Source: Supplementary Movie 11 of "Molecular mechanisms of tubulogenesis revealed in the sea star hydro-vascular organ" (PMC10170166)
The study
The authors use larvae of the sea star Patiria miniata to study how tubes form in an intact animal. The organ of interest, the hydro-vascular organ, starts as two tubes, left and right, that grow from the tip of the developing gut towards the posterior end of the larva and eventually join into one system.

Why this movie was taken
It is part of the description of the fully formed organ in a living animal. A single late larva is filmed in bright field with a 20x objective. There is no fluorescent marker, and no genetic or drug treatment is stated. It is one panel showing the whole larva. The green particles are algae in the stomach. Dashed arrows added by the authors mark places to watch when they appear. The number at top left is time in seconds, running from 0 to 59 over 172 frames (about 0.35 s apart if evenly spaced). Scale bar 100 µm.

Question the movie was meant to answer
What, if anything, do the tubes of the hydro-vascular organ do in a live late larva over about one minute?

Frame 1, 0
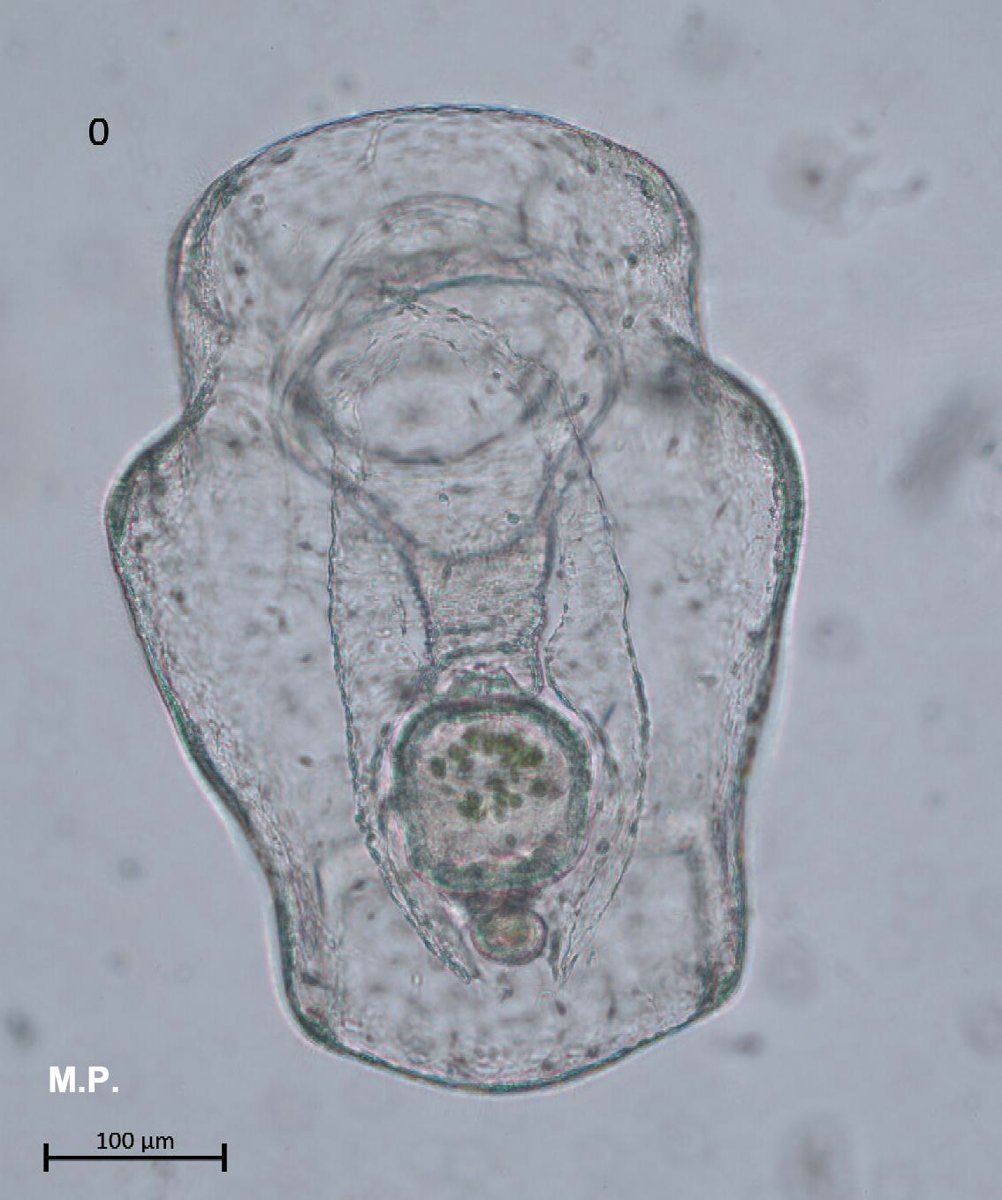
This late larva carries two fluid-filled systems side by side: a gut that swallows and digests algae, and the hydro-vascular organ, whose left and right tubes are sheets of epithelium around a lumen. The gut runs from the wide mouth through a tapering oesophagus to a round, thick-walled stomach holding algae, then a small intestine. The thin-walled tubes flank the oesophagus and stomach and taper beside the intestine, while an arch of the same thin wall crosses the mouth region, so they appear to have joined at the anterior end.

In sea star larvae, these coelomic tubes connect to the seawater through a hydropore, and part of the left one later contributes to the adult water vascular system. Their walls are known to acquire muscle, and cilia can move fluid inside. Contraction could therefore stir or push fluid, perhaps also helping to bend or stiffen the body. The movie asks whether unstimulated tubes contract, and whether any narrowing is local, travelling or repeated, as opposed to passive displacement by swallowing or body bending.

At the start both tubes stand open, with smoothly curving outer walls and no obvious local constriction. The algae show that the larva has fed, but one frame cannot reveal whether tube or gut muscle is active.

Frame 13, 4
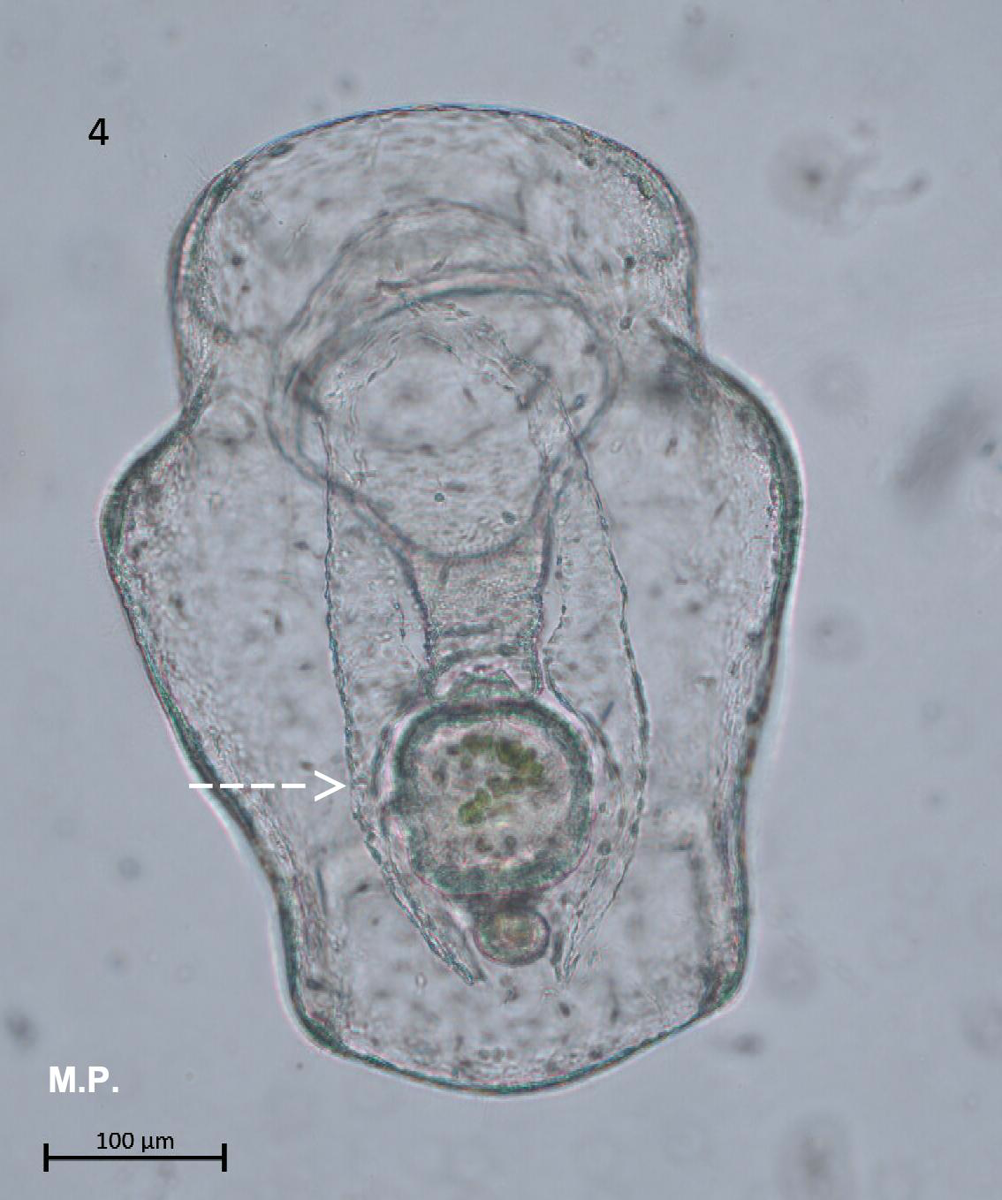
One tube twitches: it shortens along its length without being squeezed. It stays quiet for about 3.4 seconds. Then, within about a second, its outer wall beside the oesophagus slides about 2.5 µm rearward while the wall beside the stomach slides about 3 µm toward the head and bows outward by 1-2 µm. The two stretches converge on a point near the stomach entrance, a shortening of roughly 5 µm in 125 µm. Muscle running lengthwise in the tube wall would do this; ring muscle would narrow the lumen, which stays open.

The opposite tube does not shift measurably, and the stomach, the tip of the twitching tube and the posterior body move less than a micrometre, so neither drift nor the gut explains it. The nearby body wall follows only weakly. The authors' arrow appears on this tube beside the stomach just after the wall begins to slide.

Inside the stomach the algae regroup from a scattered cluster into a diagonal band while the thick wall keeps its outline, so cilia probably stir them.

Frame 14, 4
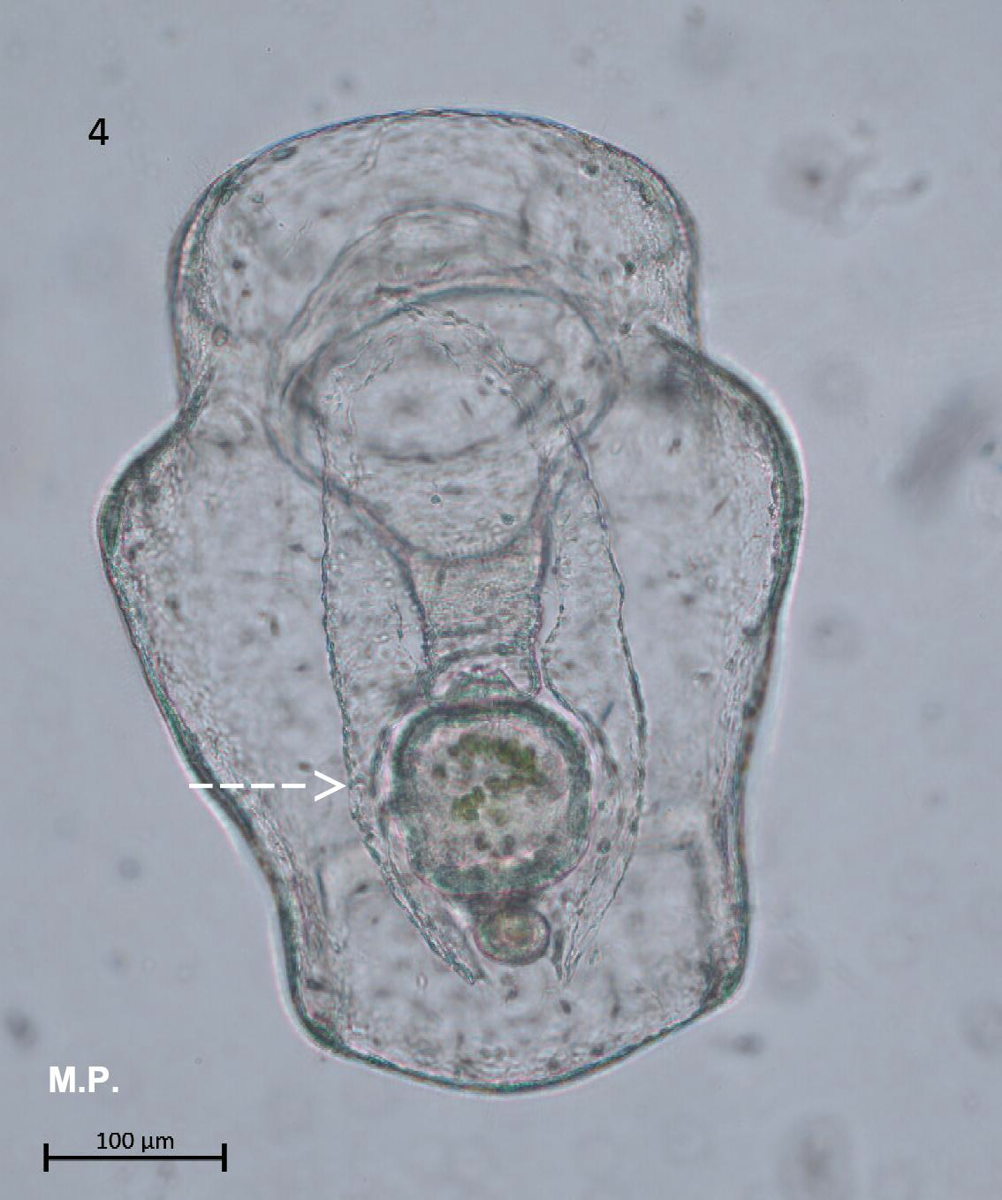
A much larger movement now begins at the larva's anterior end, while the marked tube keeps shortening. In a single frame step, about a third of a second, the front of the body draws back by nearly 3 µm, and the arch of the tubes and the lower mouth rim move rearward with it by about 2-4 µm. The posterior end moves about a micrometre the other way, so the body is shortening rather than drifting. The speed points to muscle, though which muscle is not visible.

In the marked tube, the outer wall beside the oesophagus slides another micrometre rearward, prolonging the lengthwise twitch that began just before. The outer walls of both tubes also move 1-2 µm toward the same side, the marked one away from the gut. This sideways shift fits a slight bend of the body; it does not argue against contraction, because a lengthwise muscle shortens a tube without narrowing it.

The lower mouth rim sharpens again, so the oral region is probably changing depth as well. The algae's diagonal band loosens slightly inside a round stomach.

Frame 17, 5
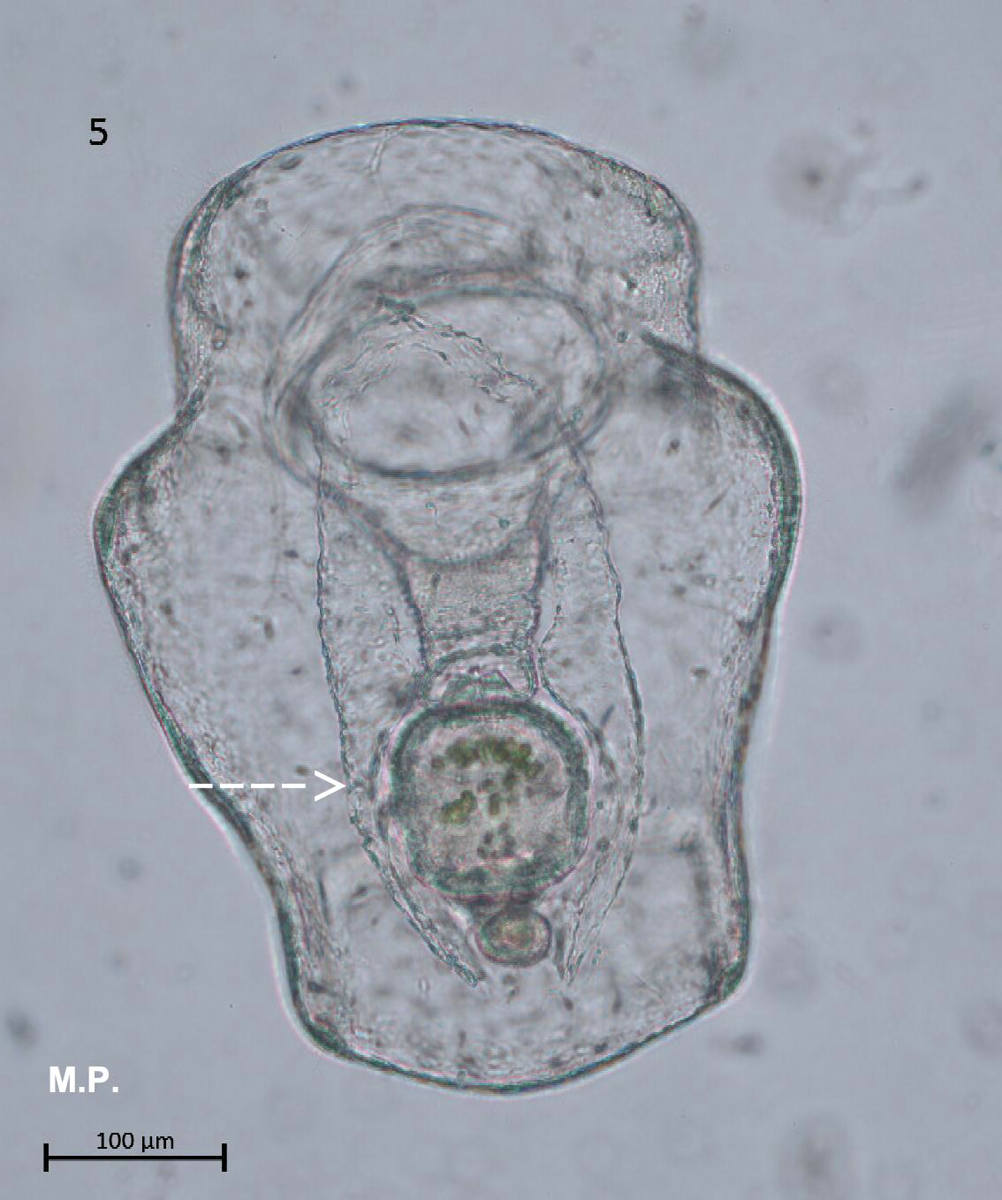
The anterior pull that has just begun now spreads through the front of the tube system. In about a second the joined arch across the mouth changes from a curve to a straighter, thicker, beaded band. The front of the body draws back by roughly 5 µm, and the mouth's lower rim moves about 10 µm towards the stomach while its upper rim barely moves, widening the opening. The posterior body stays put, so whole-larva drift cannot explain this.

Between the top of the arch and the opposite tube beside the oesophagus the distance falls by about 4 µm, whereas the same tube further back keeps its length. This fits shortening of the anterior tube by lengthwise muscle. Other muscle may do it instead: in sea star larvae dorsal muscle is known to bend the whole body (PMC6417731), and a bend out of the plane would also foreshorten the arch.

Beside the stomach both lumens remain open; the marked tube holds the shortening from its own twitch. The algae spread into smaller clumps inside a still round stomach, consistent with continued stirring.

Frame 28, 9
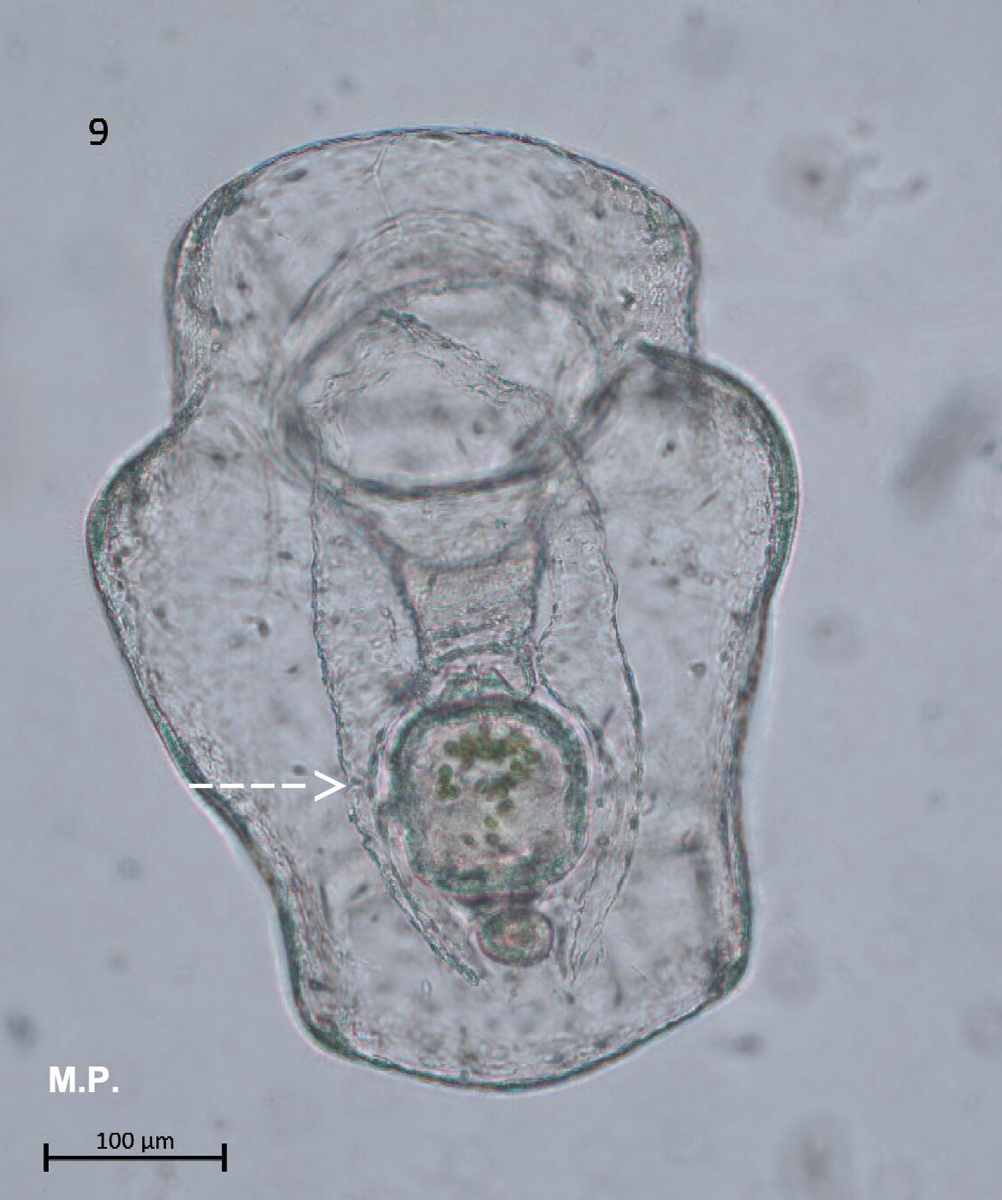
The marked tube twitches a second time while the larva's anterior end holds its pull, and then the anterior end is drawn back again. The first pull levels off within a second and is held with only a slight give, so it was not a brief jerk. Near 7 seconds the marked tube's outer wall beside the oesophagus slides about 1 µm rearward and the wall lower down slides over 1 µm toward the head, a further shortening of some 2-3 µm. The opposite tube shows no such change, so this twitch belongs to one tube.

In the last second the arch shifts about 7 µm towards the stomach, together with the lower mouth rim, and the front of the body retracts another 4 µm. The arch's outer wall becomes nearly straight, as if pulled taut. Muscle in the anterior tube wall, around the mouth or in the dorsal body wall could be shortening further; these parts move together, and tilt may add to it.

Both lumens beside the stomach stay open, and the algae gather slowly towards the oesophageal side.

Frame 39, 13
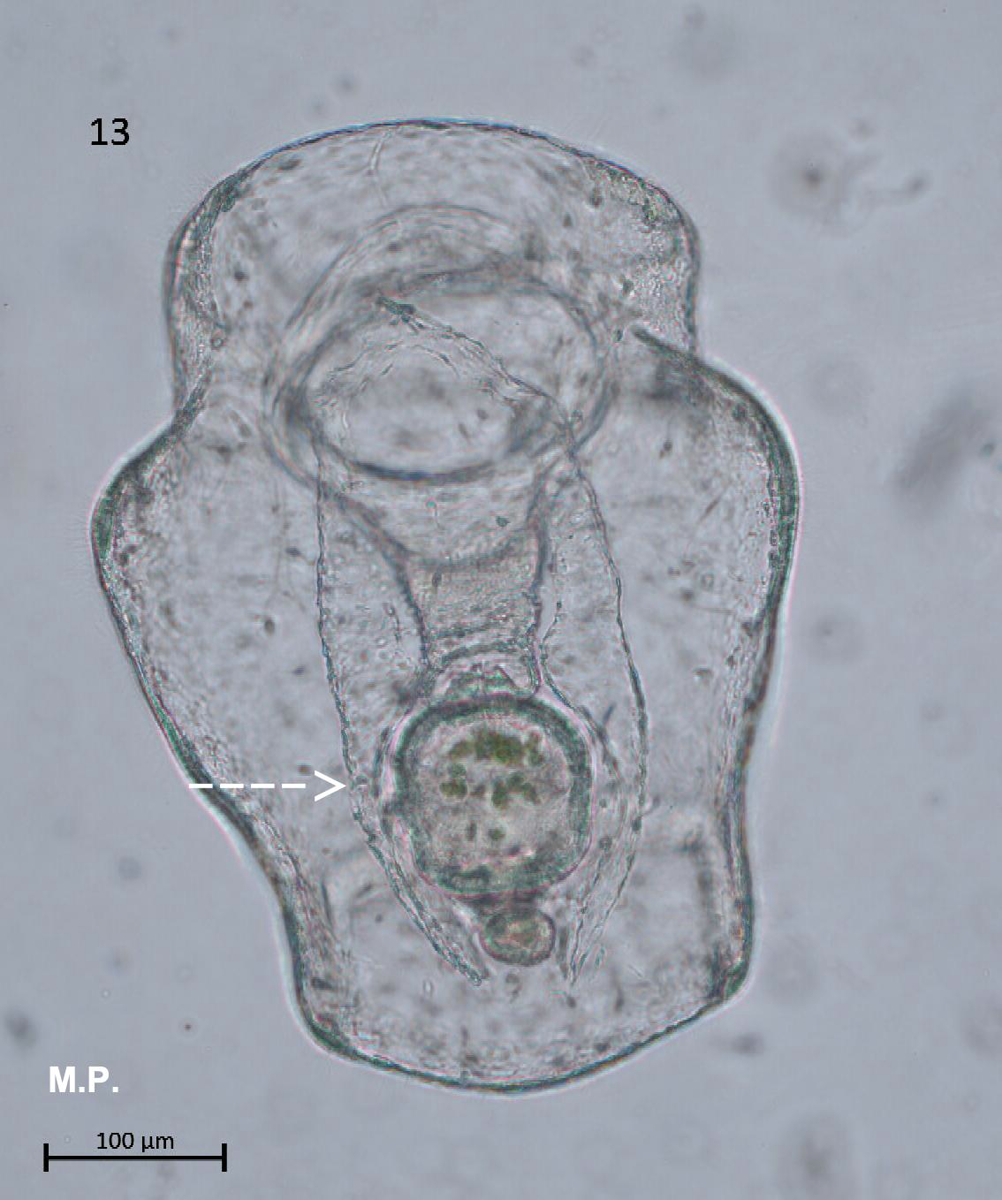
The anterior end of the larva holds its pulled-back state for about two seconds, then lets go, and the marked tube twitches for a third time during the release. The front of the body starts to re-extend near 11.5 seconds and gains about 5 µm by the end of the interval. The arch and lower mouth rim move forward by about 5-7 µm, narrowing the mouth, and the dark fold between mouth corner and body edge fades. This reversal fits muscle releasing tension, with elastic tissue or body fluid pressure probably restoring the shape; a change in tilt could contribute.

At about 12.4 seconds, while the front is lengthening, the marked tube shortens again by 2-3 µm as its wall beside the stomach slides toward the head. The opposite tube does not shorten. Opposite movements at the same moment suggest that the twitch of one tube and the anterior pull are controlled separately.

Both outer walls also shift a few micrometres the same way as the body straightens. The lumens stay open, and the algae keep rearranging inside a round stomach.

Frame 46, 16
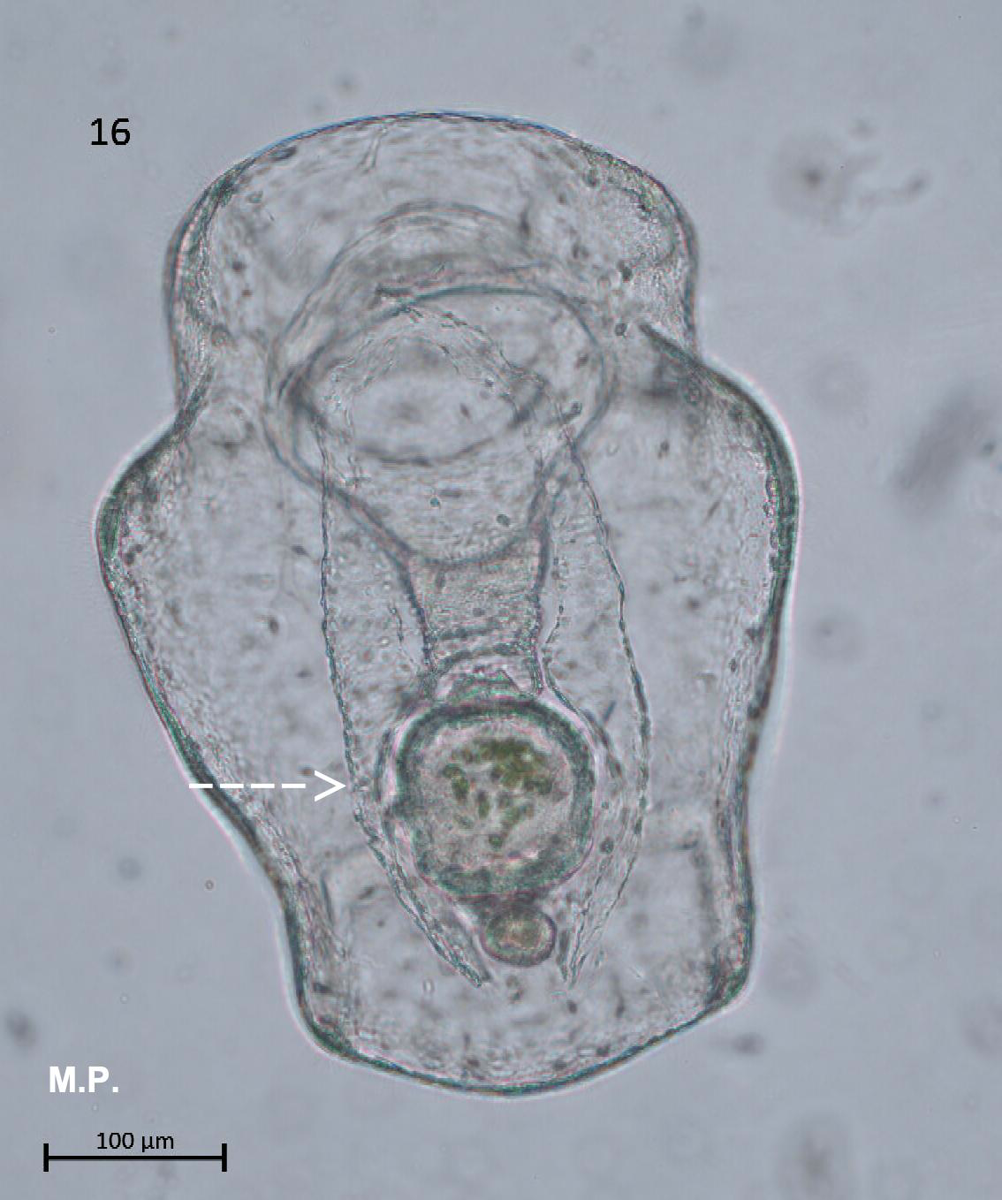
The anterior end of the larva goes on relaxing, now gradually over about three seconds after the quicker release just before. The front of the body extends another 3-4 µm and the lower mouth rim moves about 10 µm forward, while the upper rim stays nearly in place, so the mouth narrows further. The arch of the tube system regains some of its curve, having been a nearly straight band. This slow tail fits muscle tension fading while elastic tissue and fluid pressure restore the shape, though I cannot say which muscle was active. The upper rim sharpens as the lower one fades, so some of the apparent narrowing may come from the oral region tilting in depth.

Beside the oesophagus and stomach both tubes remain open. Their outer walls shift only 1-2 µm, in the same direction, and the arrowed site shows no constriction. The algae change from two rows into a looser cluster trailing towards the intestine, while the stomach stays round, consistent with continued stirring.

